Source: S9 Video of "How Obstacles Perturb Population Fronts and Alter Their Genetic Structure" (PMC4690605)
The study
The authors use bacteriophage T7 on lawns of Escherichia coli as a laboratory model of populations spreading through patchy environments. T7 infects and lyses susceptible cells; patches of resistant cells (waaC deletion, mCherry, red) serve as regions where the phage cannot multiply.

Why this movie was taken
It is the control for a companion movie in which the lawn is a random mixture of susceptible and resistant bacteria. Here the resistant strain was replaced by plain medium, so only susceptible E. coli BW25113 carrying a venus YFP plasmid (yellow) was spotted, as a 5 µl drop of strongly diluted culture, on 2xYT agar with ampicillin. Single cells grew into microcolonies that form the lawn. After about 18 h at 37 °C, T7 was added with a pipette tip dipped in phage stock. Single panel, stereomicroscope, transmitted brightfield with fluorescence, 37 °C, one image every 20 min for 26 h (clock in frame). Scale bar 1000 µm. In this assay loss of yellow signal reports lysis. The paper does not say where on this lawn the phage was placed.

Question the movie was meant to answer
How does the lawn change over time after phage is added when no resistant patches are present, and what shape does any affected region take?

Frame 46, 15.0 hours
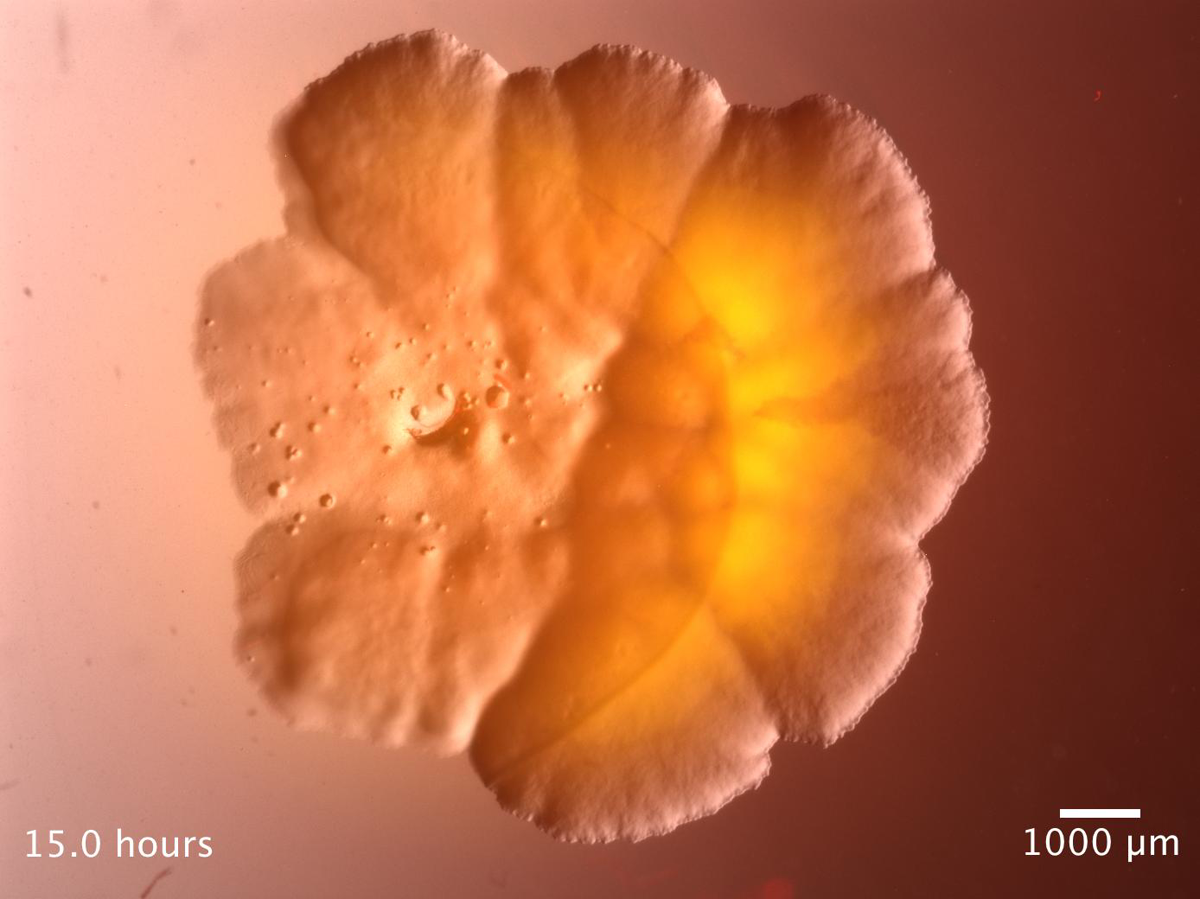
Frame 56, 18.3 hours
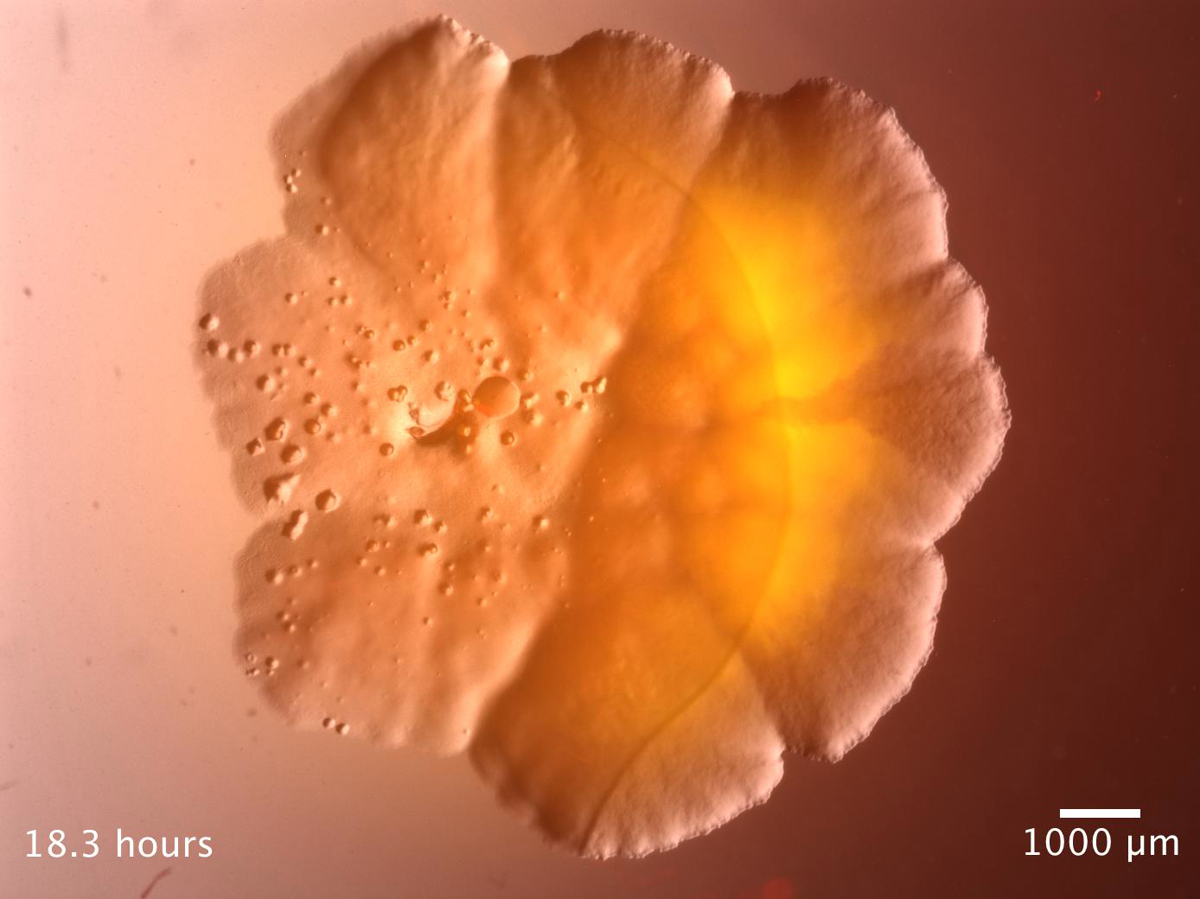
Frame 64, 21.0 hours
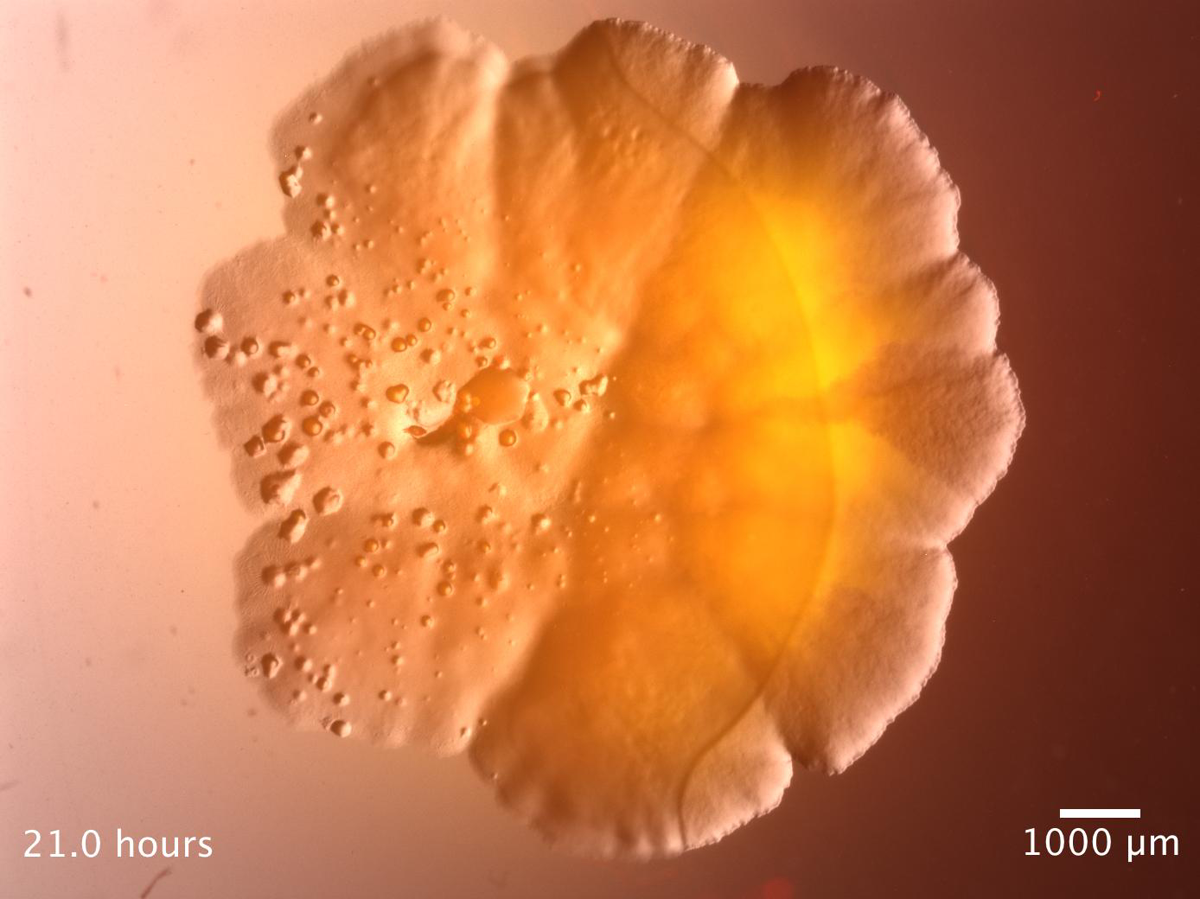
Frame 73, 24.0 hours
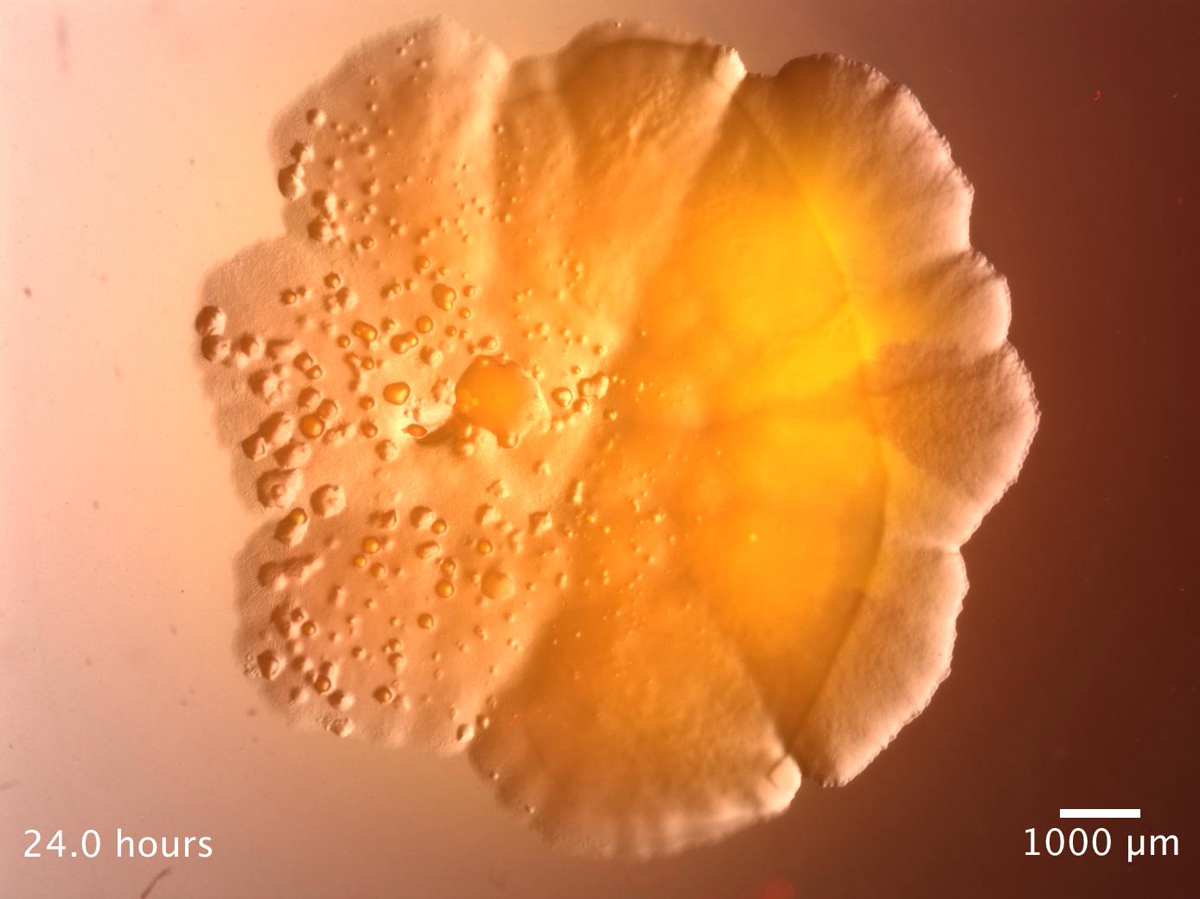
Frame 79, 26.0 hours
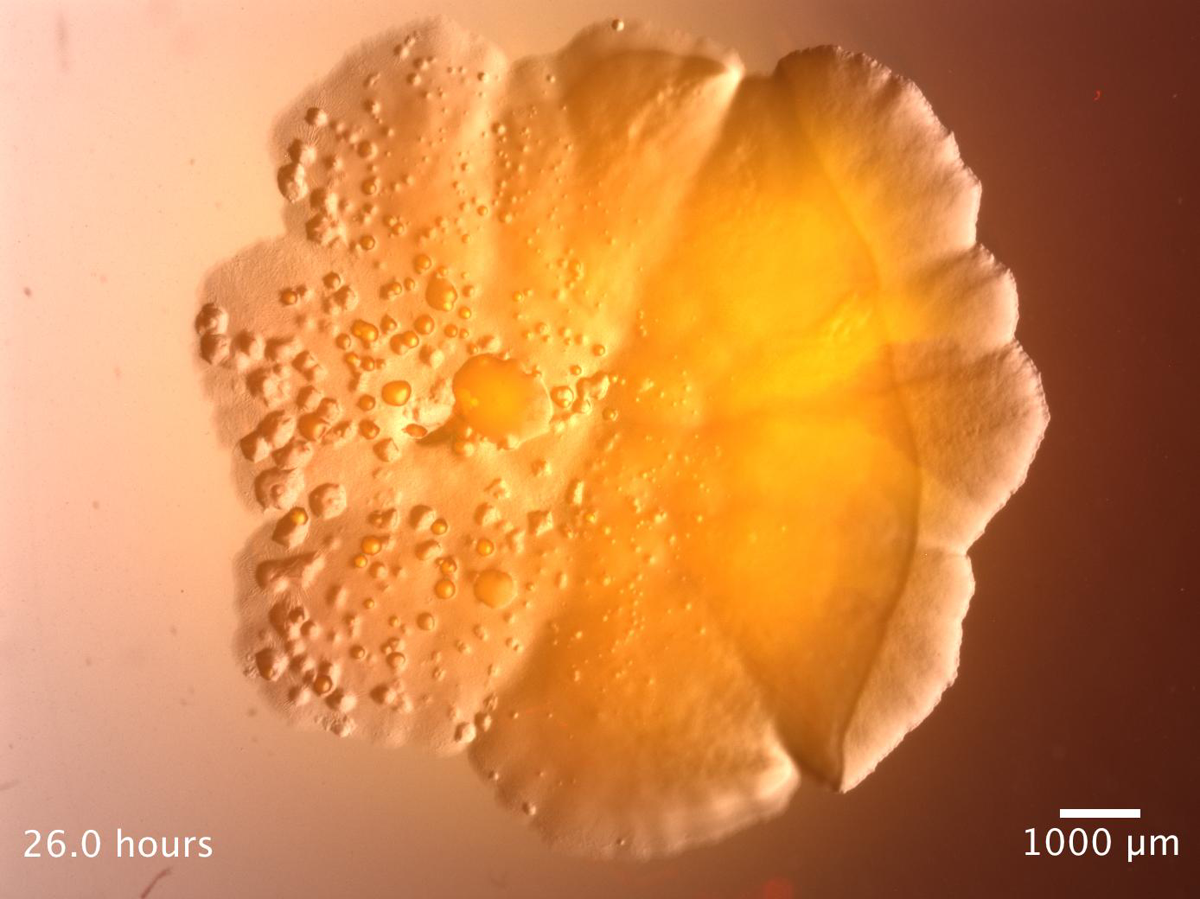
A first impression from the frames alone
Sharp Venus boundaries between clones survive passage of the lysis front. Seen: the dark stripe running inward from the Venus-poor wedge stays visible behind the front, and the edge of the darker patch in the lower right-hand lobe still shows for 1-3 h after the relief edge passes. Known: a free protein the size of Venus should blur over hundreds of micrometres in a few hours in water or a dilute gel. Inference: much of the Venus behind the front is not freely mixing. It may sit in intact deep cells, ghosts or a viscous, crowded lysate, so the visible front may mark lysis of only part of the cell layer. This would make loss of yellow a poor measure of killing in thick colonies.

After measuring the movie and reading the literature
Colony's fluorescent pattern survives passage of killing virus
After a wave of bacteria-killing virus passes through a colony, part of the fluorescence fades but what is left keeps its original pattern for hours without spreading sideways, so some of the protein is probably still held in place rather than floating free.

The test that would settle the cause, bleaching or viability staining behind the front, cannot be run on a movie. No movie here shows freed protein blurring, so there is no positive control. What follows is firm on pattern and tentative on cause.

When T7 crosses a colony of Venus-labelled E. coli, lysed cells should spill a small soluble protein that spreads through wet agar within hours, and fluorescence boundaries should smear. They do not. In 22 of 27 blocks of this movie, and 23 of 24 of the companion S8, the yellow pattern five hours after the front still matches the pattern before it (r at least 0.75). Six blocks do not, one of them with r of 0.17.

The pattern does fade. In S9 only 14% (early front) to 30% (late front) of its amplitude remains at five hours, and it is still falling. But fine detail fades about as fast as coarse detail, whereas sideways diffusion would erase fine detail first. The dark stripe leading in from the Venus-poor wedge is 128-140 µm wide (sigma) before the front and 119-126 µm for almost seven hours after it. The wedge edge does not widen at three positions, followed for one to two hours. The lower-lobe edge stays visible, but its earlier width could not be fitted.

Relief is the awkward rival. The blue, relief-like pattern persists almost fully (slope 0.87), and in S8 it is anticorrelated with yellow. Yet yellow loses most of its amplitude while blue does not, and in S9 the two are barely related. Drift is excluded where tested.

The simplest reading is that some Venus leaves soon after the front while the rest is held in place and lost slowly. Unlysed or slowly lysing cells are the likeliest holders; ghosts, aggregates or bound protein are not excluded. The first reader's idea that only part of the depth lyses is untested. Retention is greater where the front arrived later (rho about 0.6 in both movies), but time and place are confounded and the latest blocks fall back.

The paper plots a slow fluorescence tail behind the S1 front (S2 Fig) and links poor late detection to stationary phase. It does not discuss preserved patterns in the passages read. Protection inside colonies is already modelled. What is new is modest: in two colonies the internal fluorescence pattern outlives the front without widening, a caution against reading loss of yellow as a count of dead cells.

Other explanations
1. Surface relief, thickness or shading instead of Venus (about 15%). For: brightfield is merged in; the blue (relief) pattern persists through the front with slope 0.87 in both movies, so topography survives; in S8 yellow and blue are anticorrelated after the front (median r -0.32); blue is almost dark inside the colony and red saturated. Against: yellow and blue hardly correlate in S9 (r 0.10); yellow amplitude falls to 0.2-0.4 while blue stays at 0.87, so they are not the same signal; the stripe is clear in G-B and weak in blue.
2. Ghosts, inclusion bodies or Venus bound to debris (about 25%). For: immobile without live cells. Against: phage lambda lysis is explosive with escape of contents; Venus is normally soluble. Not excluded.
3. Viscous or DNA-rich lysate (about 5%): would need D over 25-fold below a cytoplasm-like value.
4. Free Venus with pattern renewed by living producers (about 5%): needs unlysed cells anyway.
5. Drift or scaling: drift excluded in the areas tested. Late brightening of the field is real and makes mean yellow unreliable; widths and local contrast are used instead, but brightening could dilute contrast ratios.

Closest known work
Nearest opened: PMC4690605 (source), S2 Fig, the same slow YFP decay behind a T7 front; left as new is that internal patterns keep their shape and width while fading.
PMC7035299 (opened, passages read): model in which colony interiors are shielded, phage penetration about 8 bacterial radii; cites the 2018 microcolony-survival work; notes T7 can grow on stationary cells. Same protected-interior idea; no fluorescence pattern or T7 front measured.
PMC10865782 (opened, passages read): lambda lysis explosive, rod-shaped ghosts remain; single cells, another phage.
PMC8346279 and PMC8509860 (not opened, search listing only): T7 bound in outer curli of E. coli biofilm with cells inside protected; phenotypic survival of sensitive cells in structured habitats.
Ten searches listed no report of fluorescence boundaries passing a plaque front unblurred; the search covers titles and abstracts of open papers only.

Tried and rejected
Mean yellow drop as a measure of lysis: about 50% early to about 10% late, but the late field brightens and the ratio exceeds 1 in some blocks, so not used. Oblique-normal edge fits were unstable; replaced by axis-aligned fits, which still fail before the front at the lower-lobe edge. Stripe fits at x=720 failed. S1 red halo as a positive control for blur was ambiguous: yellow leaks into red and resistant cells are alive. No positive control for free-Venus blur exists in these movies.

